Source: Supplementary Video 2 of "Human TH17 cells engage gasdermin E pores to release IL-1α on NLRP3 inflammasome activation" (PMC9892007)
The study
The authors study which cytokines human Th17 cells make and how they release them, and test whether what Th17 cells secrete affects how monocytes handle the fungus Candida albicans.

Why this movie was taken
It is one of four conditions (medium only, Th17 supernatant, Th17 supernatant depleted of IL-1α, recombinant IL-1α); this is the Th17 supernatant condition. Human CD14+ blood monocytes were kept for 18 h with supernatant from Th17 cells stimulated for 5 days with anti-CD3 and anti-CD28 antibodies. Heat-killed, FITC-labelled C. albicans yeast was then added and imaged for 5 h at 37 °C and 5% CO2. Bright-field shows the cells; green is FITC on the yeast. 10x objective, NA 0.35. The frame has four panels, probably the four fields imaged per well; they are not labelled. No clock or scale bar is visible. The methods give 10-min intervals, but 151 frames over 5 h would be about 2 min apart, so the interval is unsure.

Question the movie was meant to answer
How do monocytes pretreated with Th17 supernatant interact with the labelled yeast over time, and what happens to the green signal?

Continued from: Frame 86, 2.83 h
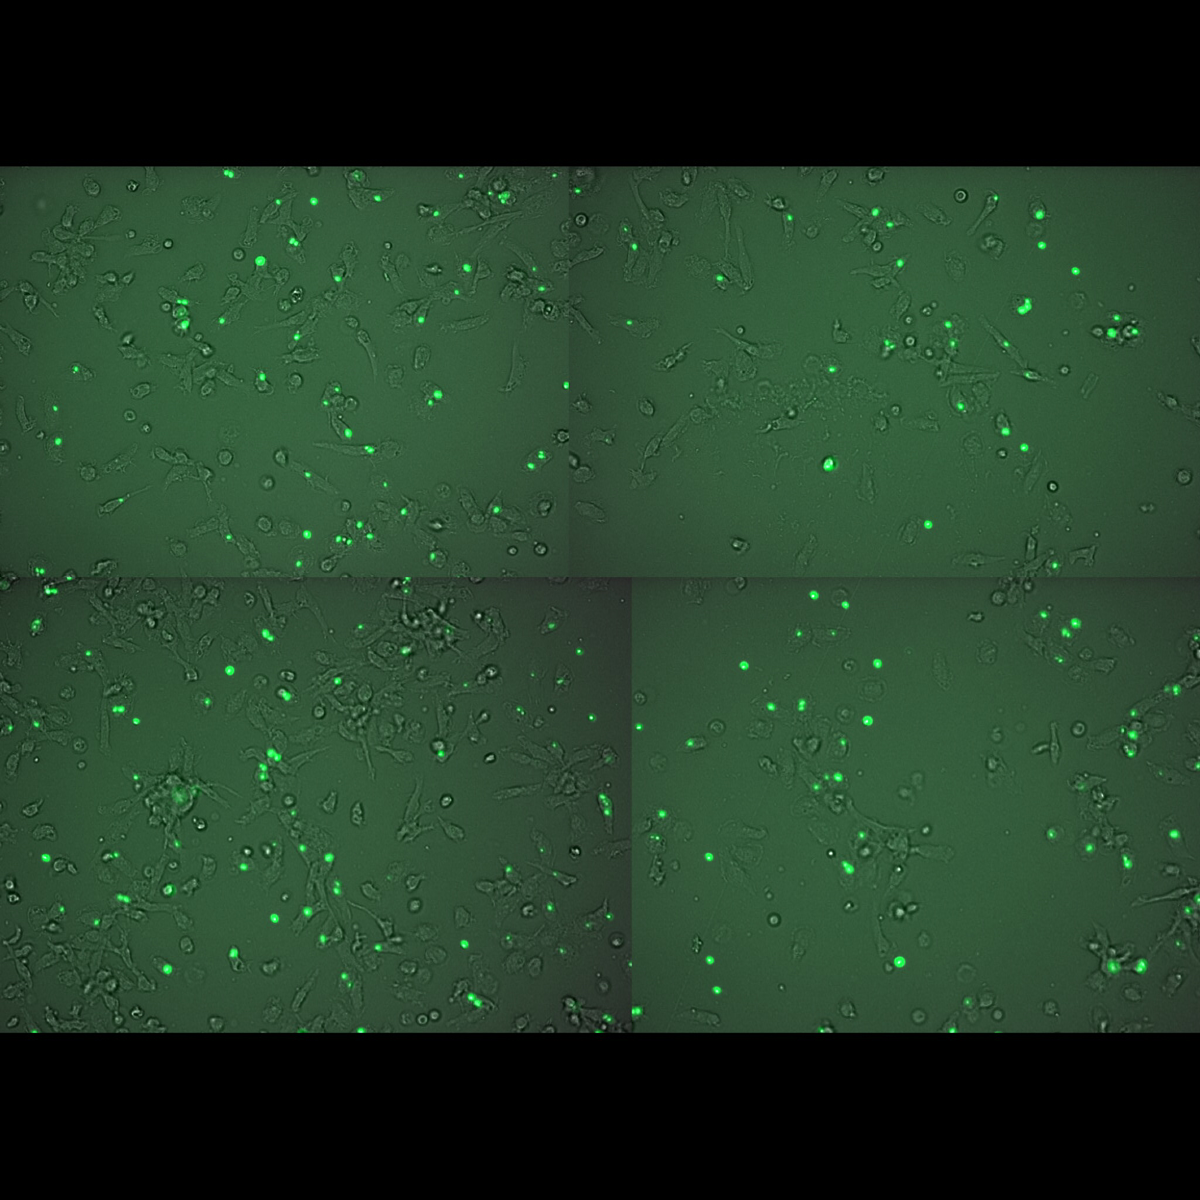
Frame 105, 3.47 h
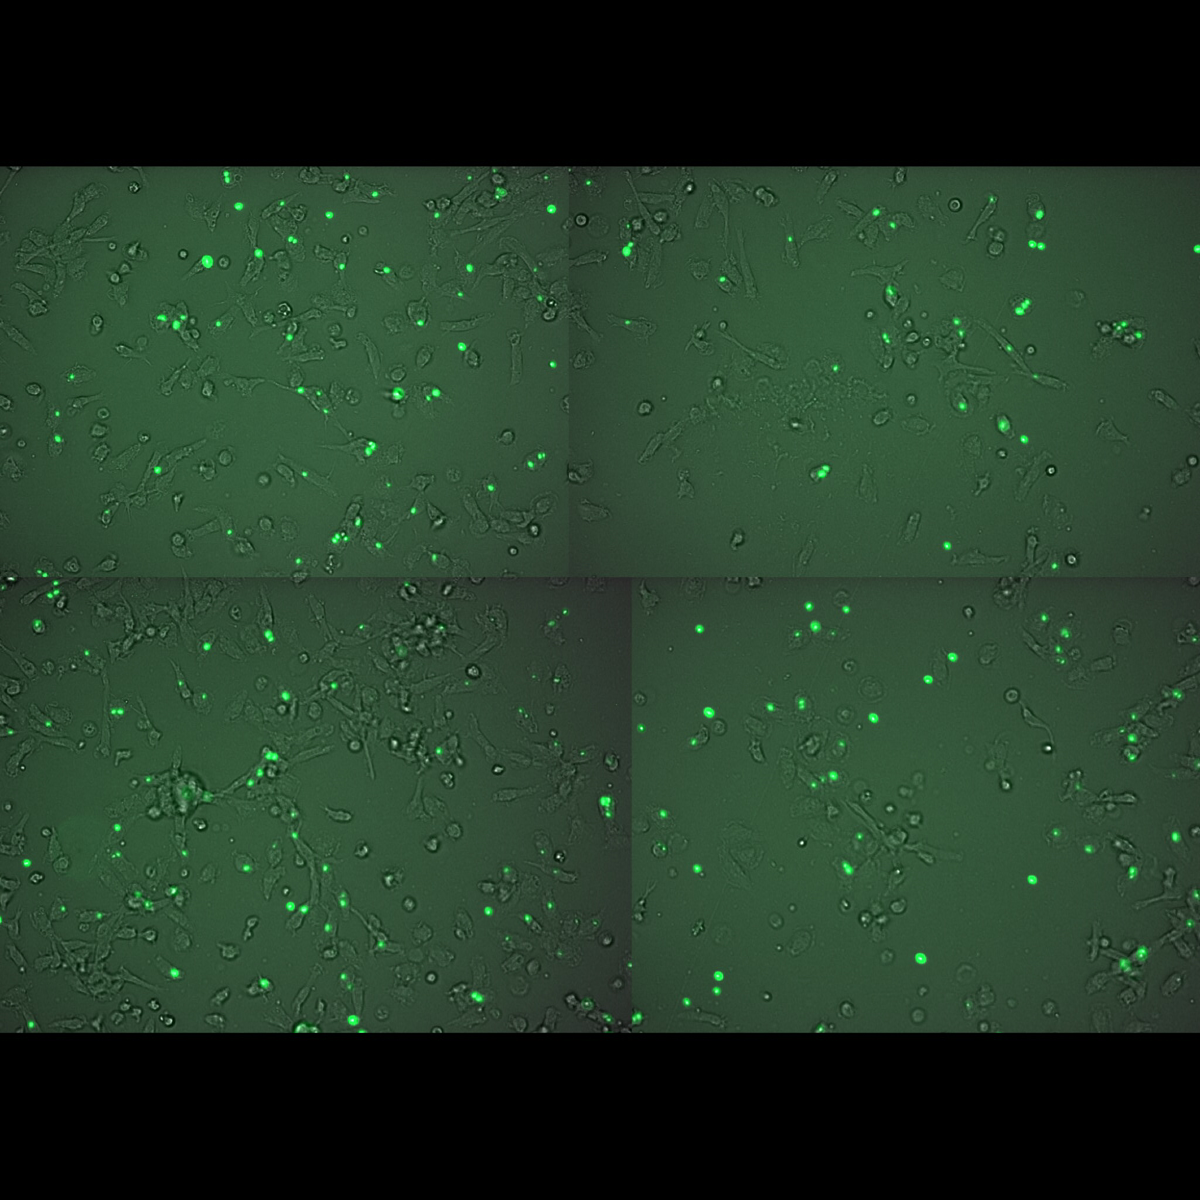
The monocytes are holding the yeast they have bound, while free yeast still drift. In the sparsest field, yeast on or beside cells barely move, including the one at the band's edge, while bright yeast in open space wander. Adhesion or engulfment therefore anchors the first group. Anchored yeast are smaller and dimmer than at the start, but drifting ones have faded too and are only somewhat brighter, so bleaching accounts for much of this and phagosomal loss for a part at most.

A three-yeast cell cluster in the upper part of another field shows a new local change: one yeast is large and bright until about 3.03 h, then by 3.13 h is a small spot, while the other two in the same cluster are unchanged. Uptake with local quenching could explain it, but that yeast had looked swollen while its cells were rounded, so it may have been lifted out of focus and then lowered.

The large knot's bright body has not returned, and by 3.27 h its cells reach out, forming a chain to a neighbouring yeast-bearing group. Out-of-focus rings at 2.93 h and after show that delivery continues sparsely.

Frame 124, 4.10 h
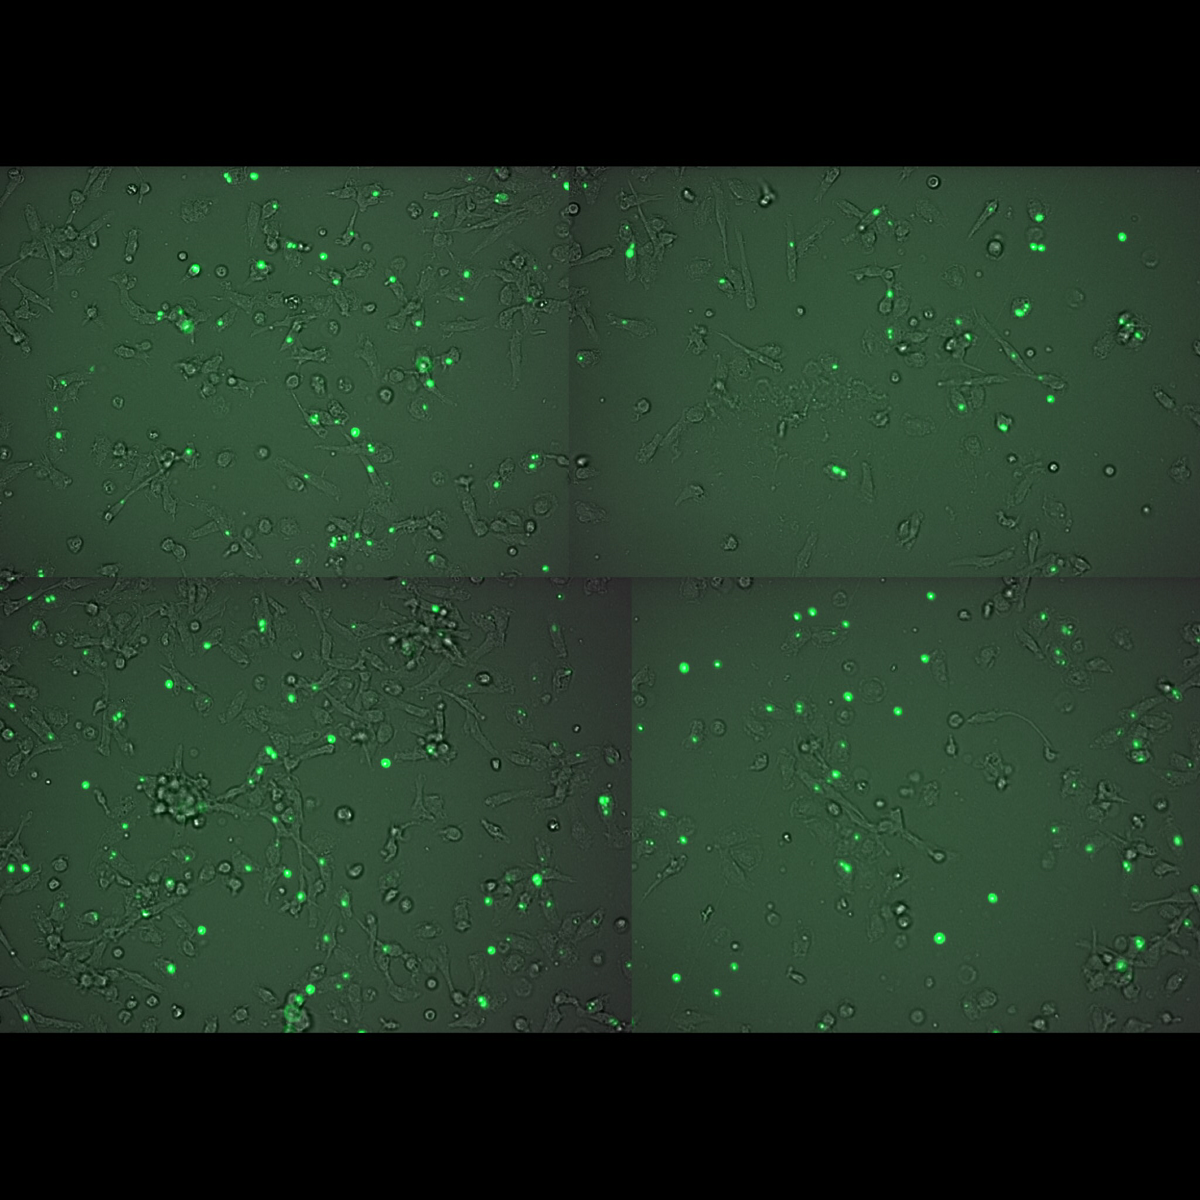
A monocyte takes up a drifting yeast in plain view. At the edge of one field, the yeast touches a round monocyte at 3.67 h, sits blurred on top of it at 3.73 h, and by 3.80 h is a small spot within the cell outline with roughly half its FITC or less; the cell then flattens and keeps it. The sequence fits engulfment within about 8 min followed by dye loss, though part of the change is a passage through focus.

Elsewhere the monocytes keep the yeast they hold. In the sparsest field, small anchored yeast hold almost the same positions and brightness throughout, while larger, free ones wander. This strengthens the case for firm binding or ingestion; any dye loss in these cells is either complete or slow.

In the densest field, the large knot rounds up into a compact cobblestone of cells with very little FITC left, still joined to the yeast-bearing chain. Its loss has outlasted another shape change, which makes a depth effect less likely; quenching or export of yeast along the chain both remain possible. A clump enters at that field's lower edge around one ring-shaped bright body, which softens into a diffuse patch after 3.8 h.

One monocyte in the sparsest field trails a long, thin tail with a small, shape-changing cell at its tip, probably slow tail retraction with a neighbour attached. Late yeast still arrive, including one reaching the upper clump of the densest field near 3.57 h.

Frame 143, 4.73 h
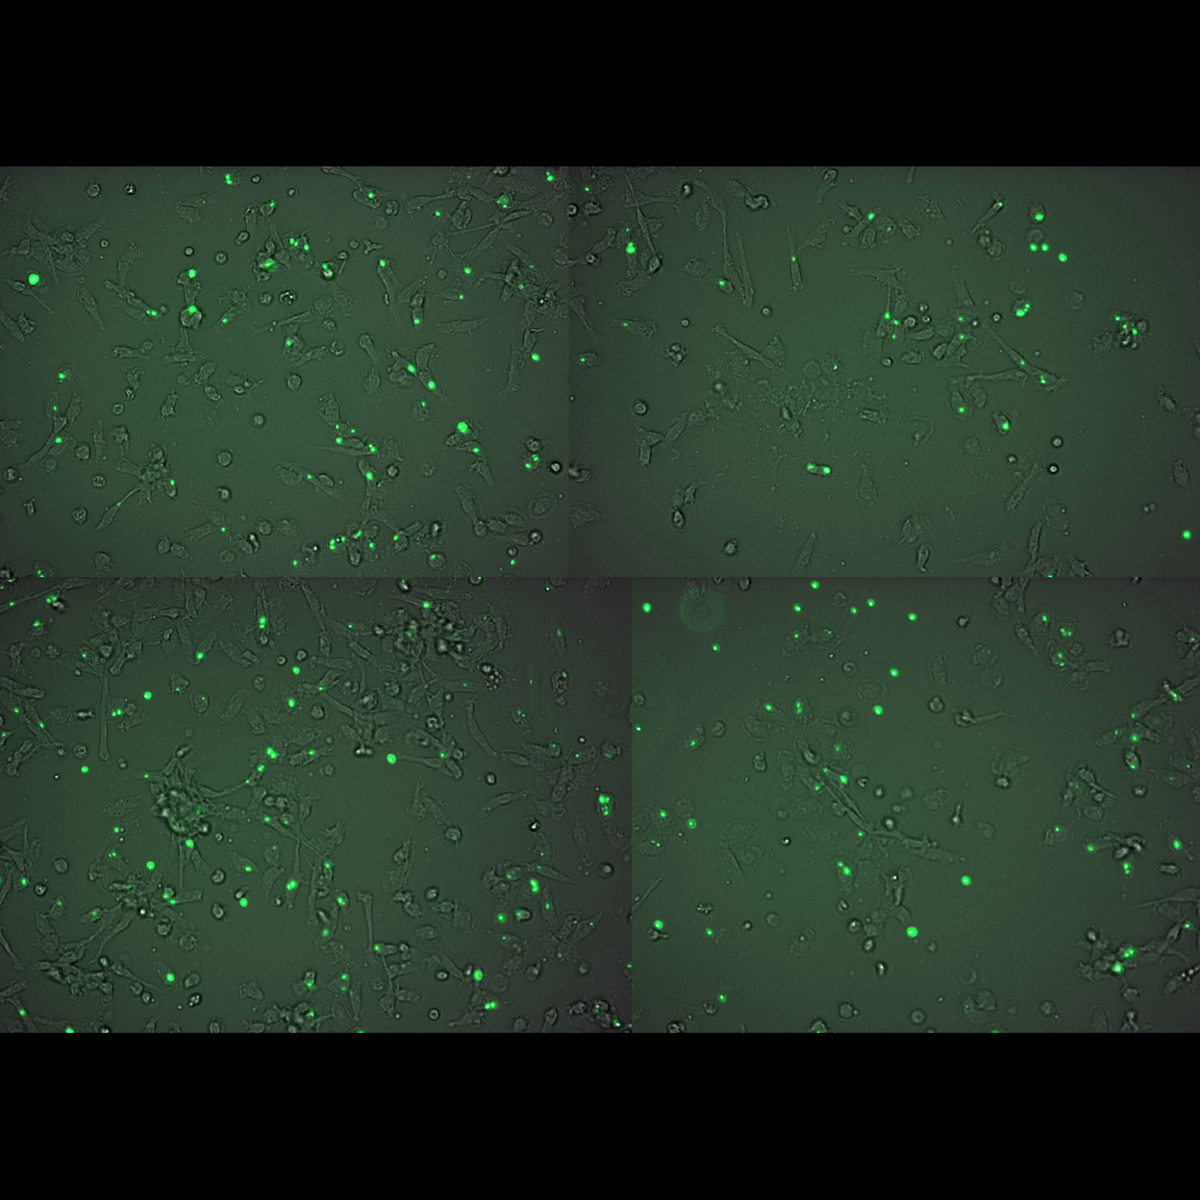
The monocytes keep cycling between packing and spreading while taking in more yeast. Near the lower edge of the densest field, a long monocyte holds a large bright yeast at its end until 4.33 h; by 4.40 h the yeast is a small spot with about a third of the signal, lying within the cell and moving with it as the cell shortens, while neighbouring yeast do not change. Engulfment with dye loss fits, though the yeast had looked larger than its neighbours and may also have come down into focus. The clump beside it loses most of its FITC between about 4.2 and 4.5 h, flickering between a hollow ring and a small spot. That points to depth changes as well as quenching, and the field edge cuts it off.

The large knot extends processes again; its interior stays weak, with a bright yeast at its lower edge. In the sparsest field, the long tail shortens while the small cell at its tip crawls along it to the cell body between 4.37 and 4.57 h, so neighbouring monocytes use each other as tracks.

Most anchored yeast remain fixed, while free ones drift in differing directions. One crawling monocyte has just reached a bright drifting yeast, a contact but not yet a capture. A fresh out-of-focus ring shows suspended yeast persist, and many yeast remain bright: clearance is incomplete.

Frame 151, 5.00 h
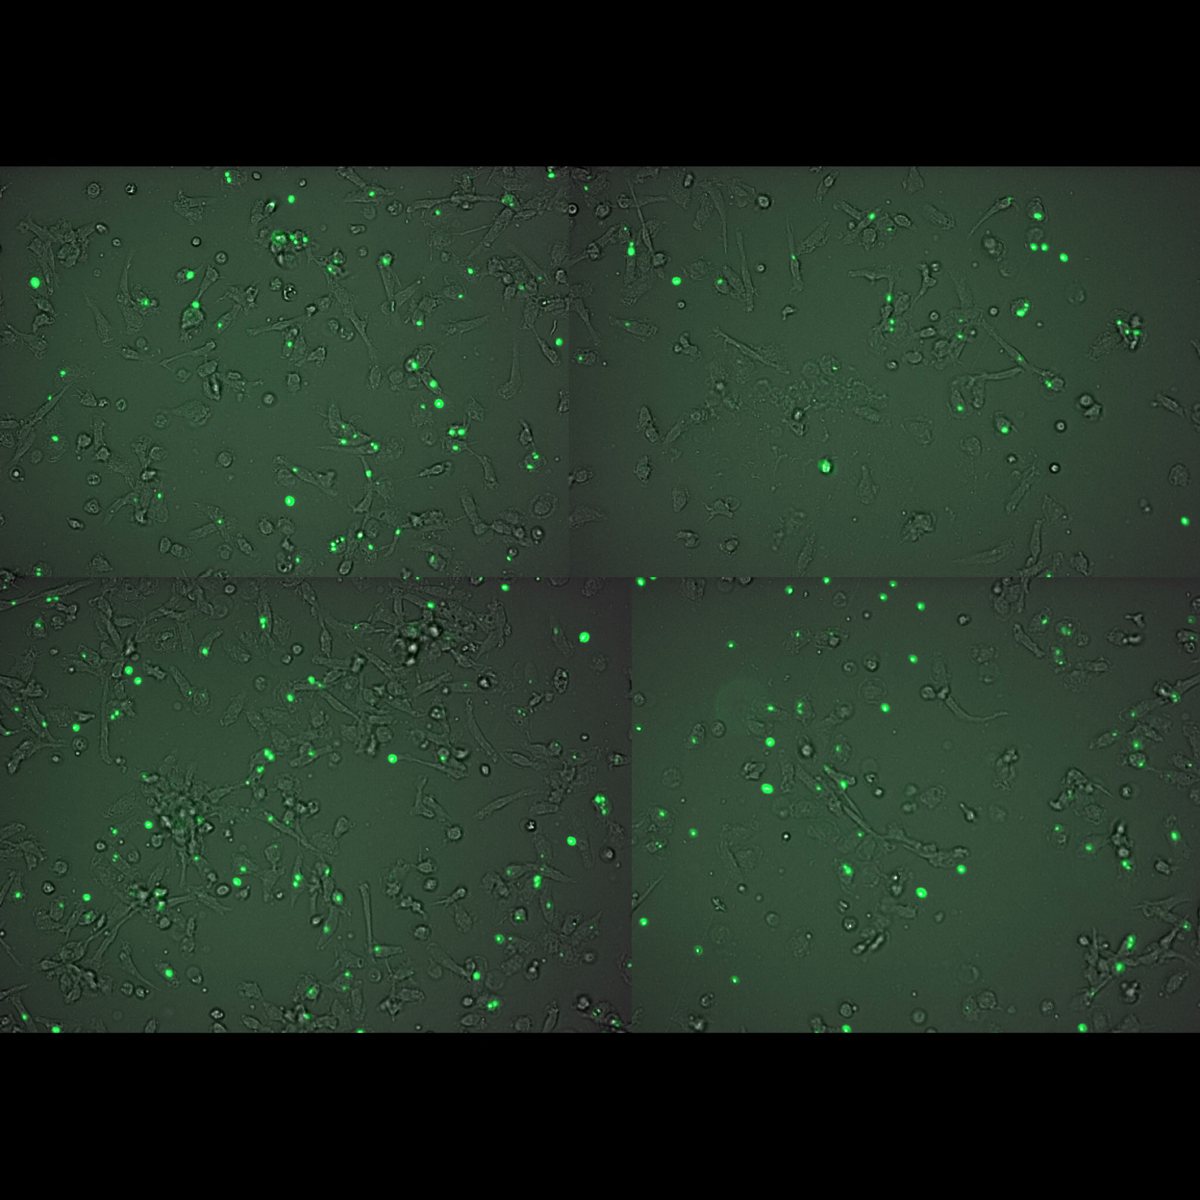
The monocytes end the movie still sorting yeast rather than having cleared them. In a sparse field, a small monocyte with a yeast at each end turns and becomes compact, and by 4.90 h its two signals form one bright body. It has carried both yeast for hours and has alternated between these two shapes before, so this is continued holding and turning, not a new gathering step. The yeast stay bright, so a firm hold does not by itself dim FITC.

In the densest field, the large knot loosens while its upper clump condenses. The lower-edge clump remains weakly fluorescent, favouring lasting signal loss there. The drifting yeast touched by a crawling monocyte at 4.73 h floats on, still bright, so contact often fails to become capture.

Near the cell band, two late yeast arrive and stay close to cells while other free yeast drift, so capture opportunities continue. Over 5 h, the monocytes bind, carry and cluster yeast, and probably engulf some; abrupt FITC loss is patchy and sits on top of a slow fade shared by free yeast. Acidification is plausible but unproven, since oxidation of the dye, bleaching and depth changes also act.

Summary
Human monocytes capture dead Candida, which can neither grow nor crawl, so adhesion, crawling and uptake must come from the monocytes while settling and fluid drift deliver the yeast. In other work, Dectin-1 drives this uptake in human monocytes (PMC4643028). At 0.00 h the cells were adherent, many clumped, and most yeast lay free. Yeast settled mainly in the first half hour, with a few later arrivals. By 0.93 h the monocytes were gathering yeast, including into a bright knot in the densest field, and becoming more elongated. The first abrupt local FITC loss came after 1.17 h. The clearest came at 2.23-2.43 h: a monocyte covered two of three neighbouring yeast, and those two lost about 70% of their signal while the third stayed bright. Similar single-cell events followed near 3.7-3.8 and 4.33-4.40 h. The knot's signal peaked at 0.7-0.8 h, lost its bright body by about 2.7 h and stayed weak. Many bright yeast remained at 5.00 h.

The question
The movie answers this partly. Monocytes pretreated with Th17 supernatant bind, carry and cluster yeast, and probably ingest many. The FITC changes in two ways: a slow fade, shared by drifting yeast (which lost more than half) and so mostly bleaching, and abrupt drops within minutes in yeast on monocytes. The drops fit engulfment with dye loss in the phagosome. Acidification is one cause; phagosomes around heat-killed Candida acidify within minutes in mouse macrophages (PMC4324242), but fresh human monocytes kept theirs near pH 7.7 for 30 min (PMC6405516), so oxidation or degradation is also possible. Some drops, especially in rounded or clumped cells, are partly depth changes. Ingestion is unresolved at 10x, and continued arrival makes total FITC a poor measure of clearance.

In the paper's other movies, one well each, medium-only monocytes stay rounder, their yeast stay loose and the yeast number keeps rising. About two thirds of yeast here could be followed for 30 frames, against 6-10% in medium, half with IL-1α-depleted supernatant and a third or more with IL-1α alone. The supernatant therefore goes with firmer holding of yeast, but much of that survives IL-1α depletion. Differences in frame timing, density and cell movement affect these figures, so an IL-1α effect on killing or quenching is not shown.

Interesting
First, monocyte clumps repeatedly pack and spread, and yeast in them switch between large rings and small spots. Packing may promote uptake or sharing of yeast, or simply shift them in depth. Confidence is high for the cycling, low for its function. Confocal imaging with a pH-insensitive second dye, with and without integrin or actomyosin inhibitors, could test this.

Second, the monocytes grow more spindle-shaped, mainly in the first hour or so, and look more elongated than in the other three movies; one trails a long thin tail at 4.10 h along which a smaller cell later crawls. This could be migration, early differentiation or failed tail retraction. Confidence is high for elongation, low for cause. Cell tracking without yeast, with differentiation markers, would separate these.

Third, held yeast differ in fate: some dim abruptly after a cell covers them, while one small monocyte carries two bright yeast for over 3 h. This could reflect ingested versus merely bound yeast. Confidence is moderate to high that fates differ. Quenching external FITC with trypan blue, inhibiting the proton pump with bafilomycin or the NADPH oxidase with DPI, and a pH-ratio dye would test it.

